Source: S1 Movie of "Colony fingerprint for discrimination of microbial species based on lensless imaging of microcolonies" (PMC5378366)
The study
The authors place a thin, sealed chamber of LB agar directly on a CMOS image sensor, light it from 12 cm above with a blue LED, and record microbes growing at 37°C without any lens. They ask whether such images can be used to tell microbial species apart, and film several species separately.

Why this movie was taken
It is the time-lapse for Escherichia coli (strain ATCC 8739), plated as a drop of diluted cell suspension on the agar under a cover glass. There is one panel, in grey levels, with no stain or fluorescent marker; contrast comes from light scattered or blocked above the sensor. The paper states that images were captured every 5 min; the clock printed at top left runs from 00 h 00 min to 10 h 00 min. The sensor pixel is 3.2 µm and its full area 6.55 × 4.92 mm, but there is no scale bar and it is not stated whether the movie shows the full area or a crop.

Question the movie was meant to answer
What can a lensless sensor record of E. coli on agar over hours, when does anything become visible, and how do size, outline and brightness behave over time?

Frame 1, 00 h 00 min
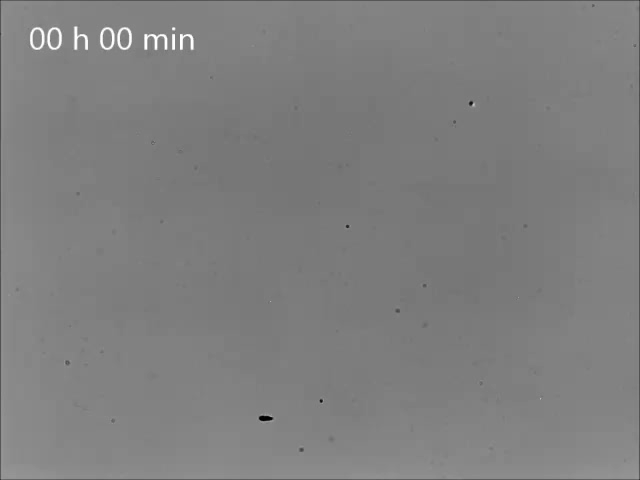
Single E. coli cells, carried in a drop of diluted suspension, have been laid on LB agar under a cover glass. The agar supplies water, amino acids and peptides at 37°C, conditions in which E. coli typically divides about every 20 to 30 minutes once it leaves lag phase. Because the cells are held against a gel, daughters tend to stay beside their mother, so each founder can build a clonal microcolony. Oxygen in the sealed chamber may become limiting, but E. coli is a facultative anaerobe and can shift toward fermentation.

The experiment asks when a clone holds enough cells to scatter or block measurable light, and how its size, outline and density then develop as nutrients and space are used.

At time zero no colony is detectable, and the agar transmits light almost evenly. The founders are presumably present but hidden: a rod about 1 µm wide and 2 µm long is smaller than one 3.2 µm pixel and nearly transparent. The scattered dark specks and the opaque elongated body are therefore probably dust or agar particles, although a few faint ones could be cell clumps; growth or its absence will separate them. Nothing here yet shows whether the cells are viable, in lag or already dividing.

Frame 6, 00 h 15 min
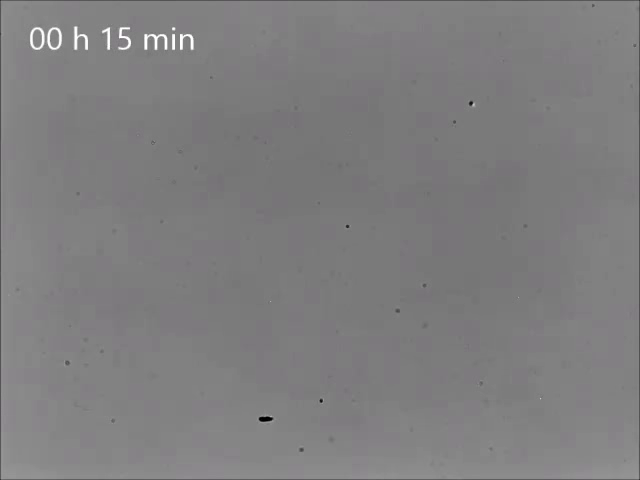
The E. coli founders have produced no detectable colony by 15 min: the agar still transmits light almost evenly, and the distinct specks and the opaque body have kept their place and size. A few faint marks differ at 15 min, but they are no stronger than the compression changes around them, so they cannot be read as growth.

This is expected whatever the cells are doing. Fifteen minutes is less than one typical division time on rich medium, and even a newly divided pair would scatter too little light to register. The cells are probably in lag phase, warming to 37°C, taking up amino acids and building ribosomes before division, but the frames cannot distinguish this from early growth or from dead cells. The unchanged specks fit inert particles, though the interval is too short to rule out small cell clumps.

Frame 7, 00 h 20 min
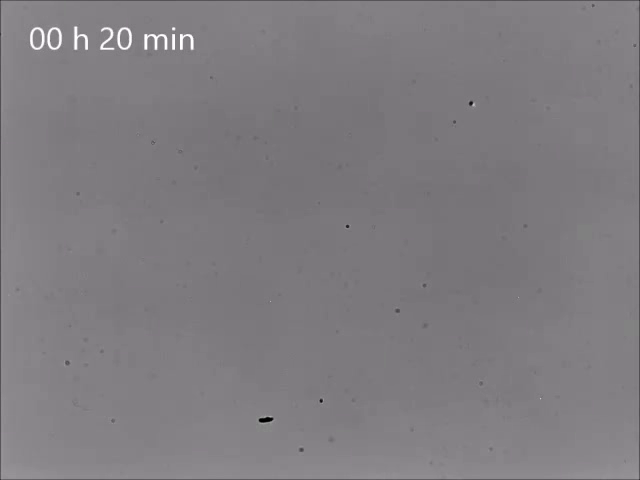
The E. coli founders still form no detectable colony at 20 min. The distinct specks keep their places and sizes, and the fainter marks beside them differ no more than the compression flicker does. The slight change in the opaque body's outline is too small to read as growth, and the small overall shift in grey level affects the whole field, so it does not report local cell mass.

Even a founder that skipped lag would have completed about one division by now, and two thin, nearly transparent rods would still cover only a pixel or so. Clones probably need several more doublings before they scatter measurable light, so this silence says nothing yet about viability or the length of lag. The cells may already be elongating and replicating DNA, but that would be invisible here.

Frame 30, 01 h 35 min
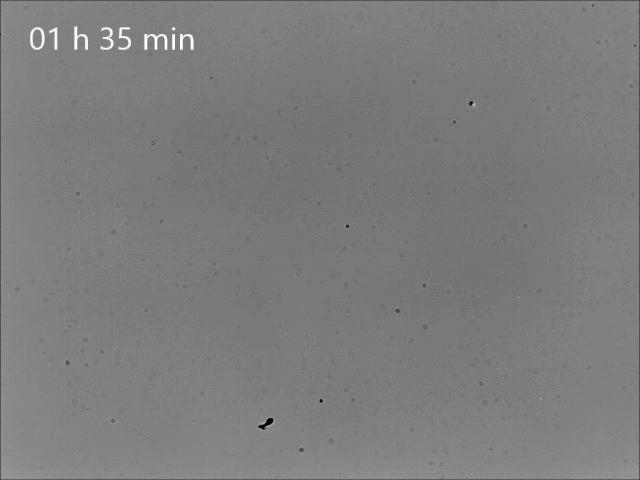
The E. coli founders have still built no detectable colony after 95 min. Many faint spots are clearer than at 20 min, but they were already there by 30 min and have not clearly enlarged or darkened since. A jump that early followed by a plateau fits image compression retaining more detail, not dividing cells, whose mass should keep rising. The opaque body changed shape and tilt between 20 and 30 min, then stayed fixed. That abrupt change suggests loose debris or a trapped bubble shifting as the liquid film settled, not growth.

The silence only weakly constrains the cells. After a lag of 30 to 60 min, founders would probably have completed one to three divisions, giving two to eight cells. At about 2 µm² per rod, even eight cells lying in one layer would cover less than two sensor pixels and remain nearly transparent. Clones may therefore already be growing exponentially below detection, though viability is still unproven.

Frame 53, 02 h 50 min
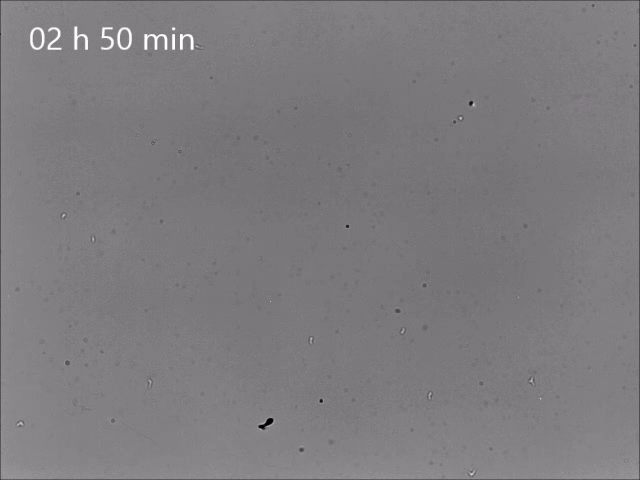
The E. coli clones have crossed the detection threshold. Eleven microcolonies now stand where the agar looked empty at 95 min. The faintest traces rise above the background at about 1 h 40 to 1 h 50 min, ten of the eleven are detectable by about 2 h 10 min and the last by about 2 h 20 min; they then strengthen in place, as dividing cells held against agar should. Emergence within about 40 min suggests founders with broadly similar lag times, though a clone's early shape also affects when it shows. With a 30 to 60 min lag and 20 min doublings, each would now hold roughly 40 to 130 cells, though none can be counted here.

The clones show bright cores with dark rims, so they probably refract and focus light, their cytoplasm being optically denser than agar, rather than mainly blocking it. Many are elongated, bent or three-pronged. Rods dividing end to end, then buckling and slipping alongside one another, could produce this, though diffraction blurs the true outline and size.

The older specks have not grown, which strengthens their reading as inert particles; one clone has merely arisen beside a speck.

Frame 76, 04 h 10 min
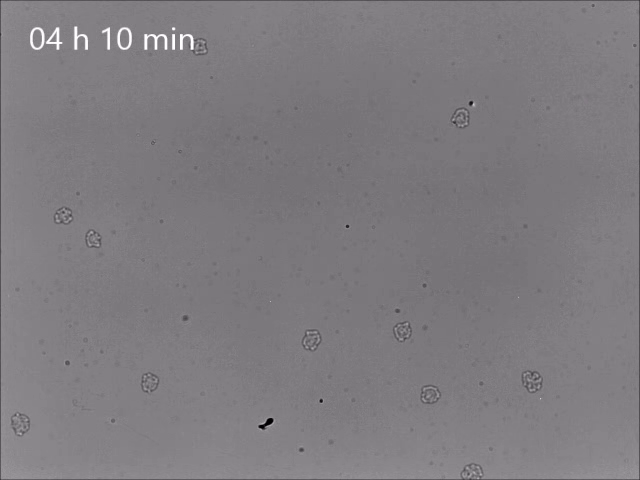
The E. coli clones are expanding fast, each pushing outward from a fixed centre. All eleven persist and stay similar in size, so most viable founders here probably left lag together. One dark spot that appears in open agar between 3 h 40 and 3 h 45 min arrives at full size and does not enlarge, so it is debris rather than a late clone. Visible area has grown roughly six- to sevenfold in 80 min, and over the last hour, when the blurred fringe matters less, it doubled every 27 to 30 min. That fits exponential growth on rich agar with no visible slowing by nutrients or oxygen, though diffraction makes the early areas approximate and any stacking of cells would hide extra mass.

The bent and three-pronged clones thickened first, then filled the gaps between their arms, becoming rounded, lobed discs by 3 h 55 min. Growing rods probably push, buckle and rotate into differently aligned domains, which evens out the early elongation and may leave the lobes.

The bright cores have become mottled, slightly darker interiors inside bright loops and dark rims. These could reflect uneven cell packing or thickness, but interference from the clone's edges could also produce them.

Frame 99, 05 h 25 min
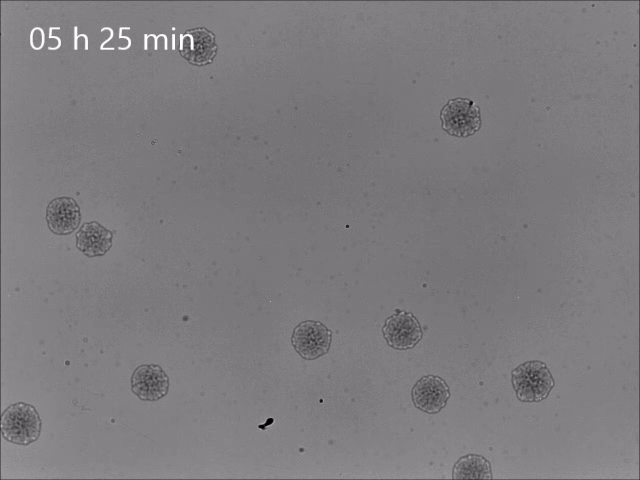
The E. coli clones are probably shifting from spreading as thin sheets to also piling up. Their diameter has about doubled, so area has grown roughly fourfold in 75 min, or one doubling per 35 to 40 min, slower than before. Yet their centres, only slightly darker than the agar at 4 h 10 min, are distinctly darker by 4 h 30 min and keep darkening, while a thin outer band stays paler. In E. coli microcolonies under agarose, a second cell layer first forms near the centre when mechanical squeezing pushes cells out of the plane (PMC4208374); the same here would scatter more light and hide biomass from the area measure. Slower area growth therefore need not mean slower division, although local oxygen or nutrient depletion could contribute.

The edges advance at a nearly steady pace, filling notches and leaving rounder, finely scalloped outlines. A steady advance fits a rim of near-constant width that drives spreading while inner cells turn to thickening. All eleven clones persist. One has engulfed the neighbouring speck, which remains in place and does not grow, so the speck is inert. The closest pair has nearly met, with no clear flattening of the facing edges yet.

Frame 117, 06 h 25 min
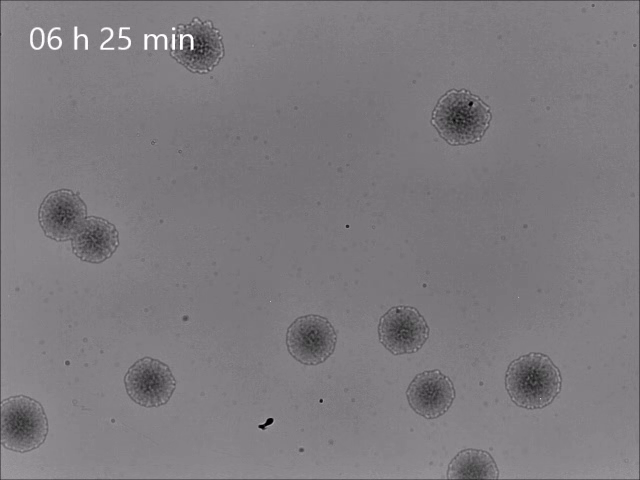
The E. coli clones are now probably growing upward as much as outward, and their spreading has begun to diverge. Area increased about 1.5- to 2-fold in 60 min, while every centre darkened steadily into a smooth gradient that fades to a paler rim. More cells stacked along the light path would scatter more light, which supports the layering proposed earlier. The top-right clone's edge kept its earlier average pace over the hour, but the three middle clones advanced about 30% more slowly than before. E. coli colonies on open agar can keep a constant radial speed set mainly by their thin, flat-lying rim, even as the interior runs short of oxygen (PMC12106844), so this uneven slowing suggests that rim cells in the middle of the field are already growing more slowly.

The closest pair met at about 05 h 35–45 min. Their facing rims then vanished, leaving no visible seam between them, only notches where the free outlines join, while the zone of contact darkened. Each clone may block the other at a hidden border, but cells could equally be overlapping or piling up there, as colliding E. coli microcolonies under agarose often do (PMC4208374).

The two uppermost clones have the more lobed edges, perhaps reflecting local moisture, chamber gap or oxygen. Another clone has surrounded a speck that stayed in place, so it too is probably inert.

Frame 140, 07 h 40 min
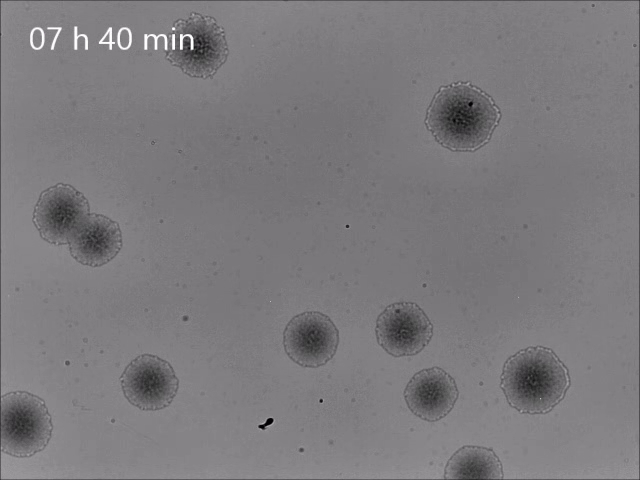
The E. coli clones are now slowing unevenly, probably because a shared resource is running short. Over 75 min, area rose only about 1.2- to 1.3-fold in the clones nearest the middle but about 1.4- to 1.5-fold in the two toward the right; the others fall between. Every clone made about half of this gain in the first 30 min, then crept, so the whole field is decelerating while the right-hand pair stays ahead.

Several clones spread farther on one side, clearest in the two fast ones. Both advanced most toward the right margin. For the lower-right clone that is away from its neighbours, but the top-right clone advanced about 1.5 times farther to the right than into the equally empty agar on its left. Depletion between clones therefore cannot be the whole explanation; oxygen or fresh agar beyond the right margin would fit, and accumulated fermentation acids could add to the slowing. The top-left clone has fallen behind both, so a special condition at the top alone no longer explains the differences.

Centres continue to darken and smooth, especially in the fast clones, so cells are probably still adding thickness as spreading slows. The touching pair keeps its outer notches while its free edges advance, but no seam is visible between the two, so blocking and overlap remain equally possible.

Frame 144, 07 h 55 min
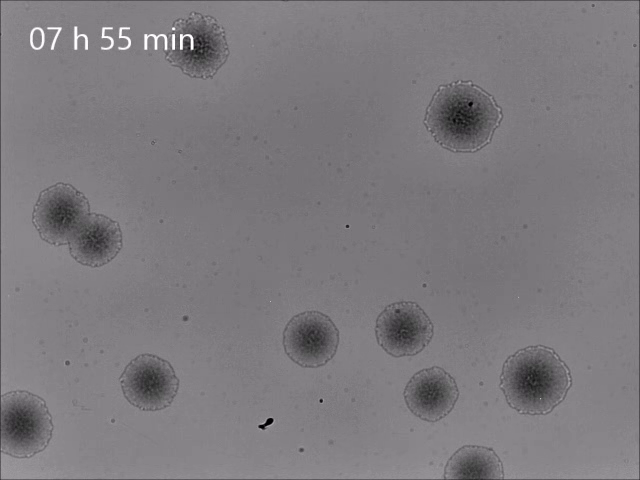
The E. coli clones are still spreading, but only slowly, and the split between fast and slow clones persists. Over these 15 min the two right-hand fast clones gained roughly 5–6% in area, slightly more slowly than their recent average. The clones nearest the middle gained perhaps 2–3%, close to the limit of what can be measured. Unrestricted cells dividing every 25 to 30 min would add about 40–50% in that time, so most cells are probably no longer contributing to outward spread. They may be dividing slowly, starved of oxygen or amino acids, or adding layers instead.

The centres of all clones darken very slightly while the open agar stays constant, continuing the earlier trend, so cells are probably still thickening the clones at a low rate. The fast clones' rims advance without obvious new lobes, which fits a thin peripheral band of growing cells still reaching fresh agar. The touching pair keeps its outer notches, and no new colony appears in the open agar, so there is no sign here of late-starting founders.

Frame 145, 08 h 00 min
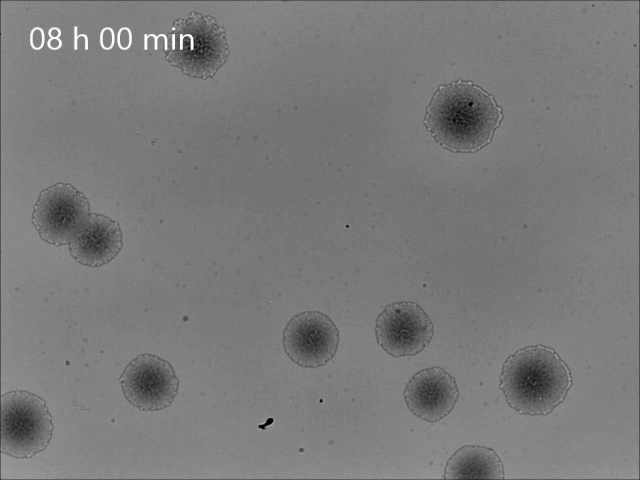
The E. coli clones barely changed over these 5 min, which fits the slow, peripheral spreading already described. The two fast right-hand clones may have advanced very slightly, but the middle clones and the touching pair show no measurable expansion. If all cells were still dividing every 25 to 30 min and feeding a sheet of constant thickness, each clone would gain about 12–15% in area, or 6–7% in diameter, even in so short a time. That would be detectable here, so most new growth, if any, is not reaching the edge.

This does not show that the cells have stopped. Interior cells could still be dividing slowly or adding layers, but the small changes in core texture are no larger than compression flicker and cannot report thickening. The pair's notch is unchanged, so neither clone is visibly overrunning the other.

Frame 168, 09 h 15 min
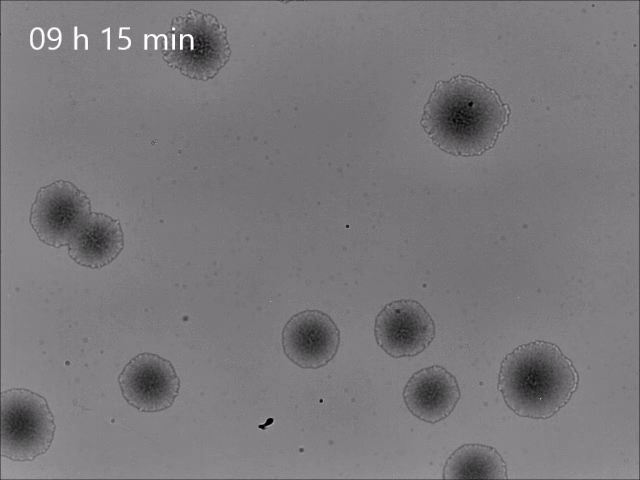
The E. coli clones are still spreading, but expansion has weakened everywhere, and the gap between fast and slow clones has widened. Over 75 min the two right-hand fast clones gained only about 22–23% in area, roughly half their gain in the 75 min before 07 h 40 min, and the clones nearest the middle about 7–9%. Their edges crept forward gradually, with no abrupt stop, which fits progressive depletion or acid build-up better than a sudden arrest.

Both fast clones advanced most toward the right margin, and two to three times less on their left. The lower-right clone has a neighbour on that left side, but the top-right clone has only open agar there, and one middle clone also gained little from the open agar above it. Competition between neighbours alone does not predict this. A supply from beyond the right margin, of oxygen or of unused nutrients, fits better, though neither is measured.

An irregular dark rim has begun to creep in at the top margin from about 8 h. It is probably the edge of a twelfth clone centred outside the field, so unseen neighbours may also draw on this agar.

The dark cores have deepened in all clones, most in the fast ones, where they have also broadened, so cells are probably still adding layers. The touching pair extends mainly on its free sides and keeps its notches, with no seam visible between the clones.

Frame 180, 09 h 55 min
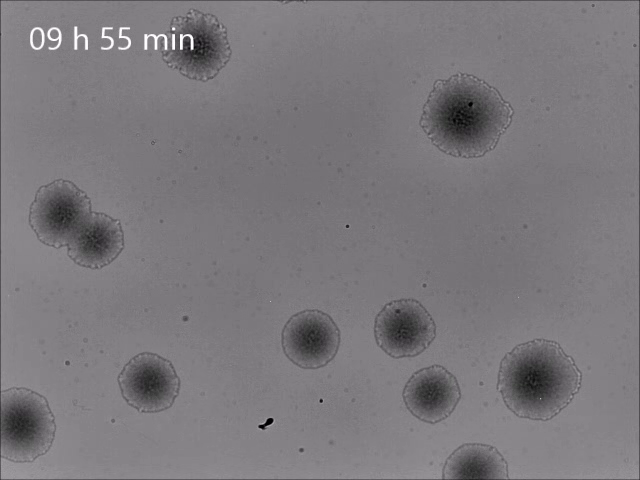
The E. coli clones are still spreading at 09 h 55 min, but more slowly again. Over 40 min the two right-hand fast clones gained only about 8% in area, below their previous pace, and the middle clones about 2–3%, near the measurement limit. The fast edges crept forward without a jump or halt, so growth seems to be fading gradually, probably through depletion and acid build-up, rather than being switched off.

Both fast clones again advanced most on their right-hand sides, by about three times as much as on their left. Fresh agar, fewer competitors or oxygen beyond the field could each feed that side.

The fast clones keep broad, dark cores and paler rims. Cores in all clones darken only slightly further while the open agar holds steady, so any added thickness is now small and is fading together with the spread. The touching pair keeps its notches, and no late colony has appeared within the field.

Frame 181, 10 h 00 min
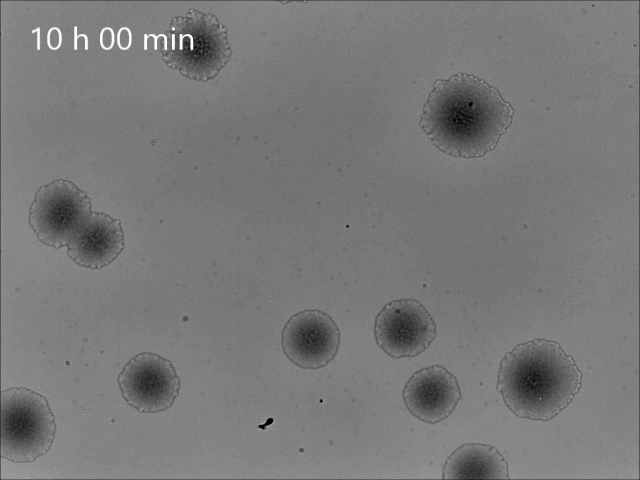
The E. coli clones show no measurable change over these last 5 min. The two fast right-hand clones may have crept outward very slightly, but the middle clones and the touching pair hold their outlines, and differences in core texture are no larger than compression flicker. Slow spreading of the fast clones at their recent pace would add only about 1% in area, so this fits continued fading growth but cannot show whether any clone has stopped.

All eleven clones remain and no late colony has appeared. The touching pair keeps its notches, though with no seam visible inside, any overlap there would be hidden. Each clone keeps a dark core, probably where cells are stacked deepest, grading to a paler, scalloped rim. What limits them is still unresolved: nutrient or oxygen shortage and fermentation acids all fit the gradual slowing. Nor does the movie show whether interior cells are dividing slowly, in stationary phase or dead, because unlabelled scattering mainly reports accumulated cell mass rather than activity.

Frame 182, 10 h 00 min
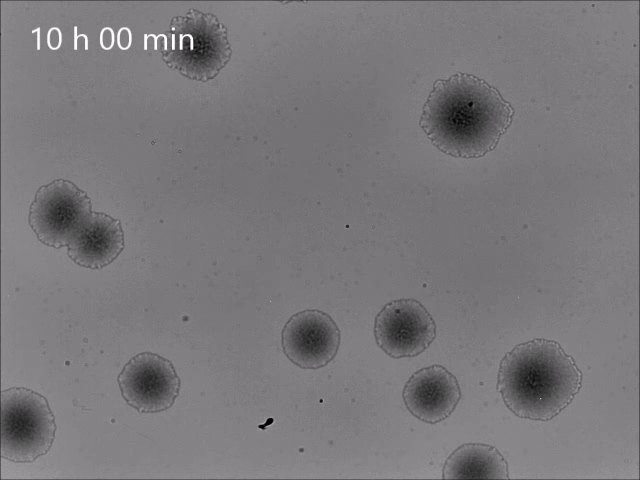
The E. coli clones show no change here, and none could be expected: the clock reads 10 h 00 min in both frames, so this is probably the final image held on screen. All eleven outlines, the dark cores and the pair's notches coincide. The faint differences in the agar are therefore compression noise, not slow growth, and the match cannot be taken as evidence that any clone has stopped dividing.

The endpoint still records how the clones were spreading last. The largest clone ends with about twice the area of the crowded middle ones, consistent with unequal access to a shared resource, though not proof of it. The thin, irregular dark sliver at the top margin crept in from about 8 h and has the bright agar fringe seen around the other clones, so it is probably the rim of another clone centred outside the field. Neighbours that cannot be seen then also draw on this agar, and spacing judged from the eleven visible clones alone understates competition.

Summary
Single E. coli cells on warm LB agar divided beside their daughters and built clonal microcolonies. Nothing clearly detectable formed in the first 95 min, probably lag plus a few divisions by nearly transparent rods. Eleven clones emerged between about 1 h 40 and 2 h 20 min and were clear by 2 h 50 min, as short, bent or three-pronged clusters. They rounded into lobed discs by about 4 h, their area doubling roughly every 27 to 30 min. From about 4 h 10 to 4 h 30 min their centres darkened while rims stayed paler, probably because cells stacked into layers as a peripheral band kept spreading. Two neighbours met at 5 h 35 to 45 min; their facing rims vanished, leaving only outer notches. The middle clones began to slow after about 5 h 25 min and the two right-hand ones slightly later and less: from 6 h 25 min to 10 h, area rose about 1.4- to 1.5-fold in the middle clones but more than twofold in the two fast ones. Resource depletion or fermentation acids probably caused this, but neither was measured. Cell death or division inside the clones cannot be seen.

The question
The movie answers it clearly for timing and relative growth, and partly for absolute size and cause. Single cells are undetectable (0 h); clones emerge at about 2 h and are distinct at 2 h 50 min. Outlines change from irregular clusters to rounded, scalloped discs (06 h 25 min), and spreading has slowed strongly by 09 h 15 min and 10 h. Brightness reverses: early clones have bright cores with dark rims, whereas later ones have dark cores grading to paler rims. The scale is unconfirmed. If the full sensor area were shown, the early clones would need doublings of about 16 to 18 min with no lag, so this is probably a crop about 2 mm wide, which would make the final clones roughly 180 to 280 µm across. Darkness is not calibrated to thickness: in the same study's Salmonella film, colonies keep a bright centre to 10 h, so core brightness also depends on how a colony's shape bends light. The contrast between those two films hints that species can differ, but one film of each is not a test.

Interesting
1. Clones of similar size at 4 h 10 min ended unequal, and the two fast ones advanced two to three times farther toward the right margin than to the left. The top-right clone did so although the agar on its left was open, so crowding alone does not explain it. Oxygen or unused nutrients entering from beyond that margin would fit. The inequality is certain; its cause is not. Varying colony spacing, sealing and added nitrate, with an oxygen sensor, would separate these.

2. Edge texture varies: the two uppermost clones are lobed all round, the lower-right one mainly on its right side, and the middle clones are three to four times smoother. Local moisture, chamber gap or faster-growing rims could cause this. I am fairly sure of the difference, since neighbouring clones share the same optics, but unsure of the mechanism. Varying agar wetness and gap, with microscopy of the edges, would test it.

3. The touching pair kept its outer notches for over four hours, but no seam stayed visible between the clones and the contact zone darkened. They may block each other at a hidden border, or pile up there, as colliding E. coli microcolonies under agarose often do (PMC4208374). Differently labelled strains and confocal imaging would test it.

